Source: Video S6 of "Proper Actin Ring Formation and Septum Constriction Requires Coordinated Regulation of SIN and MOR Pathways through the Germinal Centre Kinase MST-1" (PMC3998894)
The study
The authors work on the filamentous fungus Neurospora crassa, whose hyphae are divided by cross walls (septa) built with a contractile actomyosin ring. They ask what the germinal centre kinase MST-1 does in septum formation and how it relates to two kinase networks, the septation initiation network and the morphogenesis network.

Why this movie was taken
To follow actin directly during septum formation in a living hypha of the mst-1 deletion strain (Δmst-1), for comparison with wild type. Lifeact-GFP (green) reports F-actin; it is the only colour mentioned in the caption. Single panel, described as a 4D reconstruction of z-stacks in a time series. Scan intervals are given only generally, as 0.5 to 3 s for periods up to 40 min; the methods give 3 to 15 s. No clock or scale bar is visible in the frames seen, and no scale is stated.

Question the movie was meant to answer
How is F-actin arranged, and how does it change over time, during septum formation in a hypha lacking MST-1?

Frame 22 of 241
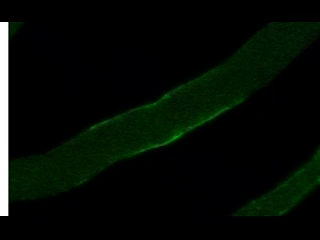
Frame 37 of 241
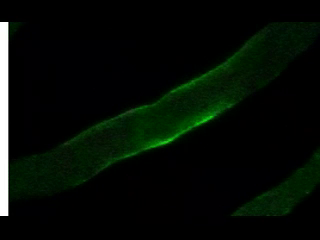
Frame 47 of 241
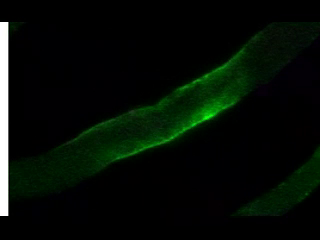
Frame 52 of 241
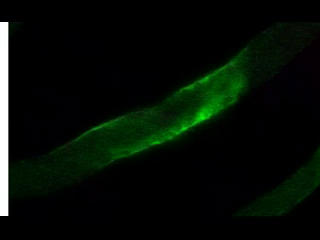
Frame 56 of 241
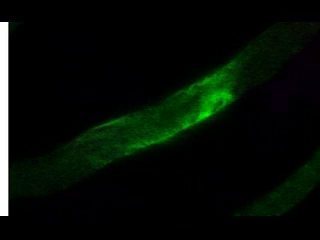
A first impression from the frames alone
The ring's end on this flank settles almost exactly where F-actin first appeared on it, after a long detour. Seen: around frames 7-14 the first distinct accumulation on this flank sits at the step. The strongest actin on this flank later lies elsewhere: a loop and margin farther along (61-71), then a focus about half a hyphal diameter away (97-110). From about frame 110 to 158 that focus slides along the cortex and stops at the step. By eye, the final ring end is within about a tenth of a diameter of the frame-14 spot. Inference: an early local mark, or the curvature itself, may persist through the disorganised phase and capture the sliding focus. This is more specific than the summary's balance-point idea, because it concerns one end of the ring. In wild type young rings are known to move before settling, so sliding alone is not abnormal; stopping at the starting spot is the unusual part. This is one event and could be coincidence.

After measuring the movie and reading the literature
Ring end lands near first actin spot
In one mutant fungal filament, one end of the actin ring that builds a cross-wall slid along the edge and stopped close to where actin first gathered there, but other ring ends in the paper's movies do not follow this as a rule and nothing shows that a mark caused it.

Said first: the tests that would establish a cause could not be run. They need many hyphae with randomised positions and a tagged cortical mark imaged with Lifeact. The repeat tests that could be run came out mixed or against.

A hypha builds a cross-wall by laying a broad tangle of actin cables under its membrane and gathering it into a ring. The first reader saw that, in one hypha lacking MST-1, the ring's weaker end stopped where actin first appeared on that flank, at a step in the outline.

The description holds for that one ring end (1 of 1). In frames 5-24 the step is the brightest of nineteen positions on this flank, though other spots come close. It then becomes one of the dimmer ones while a focus forms about 0.7 diameter along. From about frame 115 the focus slides back, settling by frame 155, about 6 pixels from the first spot, against a ring width of 8. Masks show no drift; looser outline fits would allow a larger offset. The end stops beside the step, not in it.

Nothing shows that a mark caused this. No F-actin persists at the spot. Elsewhere the match is found on 1 of 4 flanks: neither flank in wild type, one of two walls at a mutant septum followed with the formin BNI-1.

My preferred reading is slow, lopsided condensation: the late-moving end closes on an actin mass opposite that hardly moves after frame 103. Compression to a mid-point, uneven contribution and migration of an early ring are published for wild type. The BNI-1 bands in the other mutant hypha are centred on their ring on both walls. Evidence against it must be given equal weight. With a wider window, the tangle's midpoint in this movie averages 3-7 pixels on the far side of zero and ranges to -24.5, so it predicts this ring end no better than the first spot. Wild-type midpoints scatter widely too. I therefore lower this reading to about even odds. Shortest-path geometry could contribute, but its minimum is very shallow, and chance remains serious for a feature chosen afterwards.

The source paper appears to show this hypha in Fig 3C without discussing the slide in the passages read; Figs 2, S3 and S4 add nothing on ring position.

What remains is one undescribed detail, in one hypha, of a known process.

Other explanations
1. Coincidence chosen after the event: about 20%. Random end within +-60-90 px: 5.6-8.3% within 5 px, 8.9-13% within 8 px, before the choice of spot, flank and window. Only 1 of 4 flanks in other movies agrees.
2. Step or shortest-perimeter geometry: about 12%, may add to the best explanation. For: shortest chord from lower s 9 meets the upper edge at 0.5-1.0, with -3 to 6.5 within 0.5 px in frames 10-20. Against: very flat minimum; late outlines give -2 to -5.5; the end stops beside the step.
3. Persistent local mark (reader's idea): about 8%. For: offset below ring width. Against: F-actin there falls to rank 9-19 of 19 for about 90 frames; 1 of 4 flanks elsewhere agrees. BUD-4 seems not to be a landmark in Neurospora and arrives late with formin. Non-actin marks were not imaged.
4. Drift or focus artefact: about 5%. Masks show no drift; outline fits are looser.
Remaining 5%: other causes.

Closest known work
Nearest: PMC4011870 (passages opened), Neurospora wild type. Same: tangle first, cables compress to a mid-point, uneven contribution, proto-ring migrates about 4 um to its final place. Left as new: in a mst-1 mutant one ring end, not the whole ring, slides and ends within a ring width of that flank's first spot (1 event).
PMC5863765 (passages opened), fission yeast: same - geometry helps place rings; differs - cue-less cells and spheroplasts, no return to a first spot.
PMC12132425 (search abstract only): rings slide in fission yeast pmo25 mutants; no return to a first site.
PMC3998894 (source, passages opened): shows the event, does not describe it.

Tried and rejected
My own first claim, that the tangle midpoint lies within nine pixels of zero whatever the threshold, is withdrawn: a check already held -13, its window clipped the tangle, and a check gives -24.5 to +6. Outline drift fits were unstable in frames 90-151; masks used instead. Step tracking after about frame 140 rejected because the ring alters the outline. Upper-flank intensity centroid rejected: swings -21 to +35. A stop perpendicular to the axis fails by about 5 px. S7 and S3 rejected as flank tests.

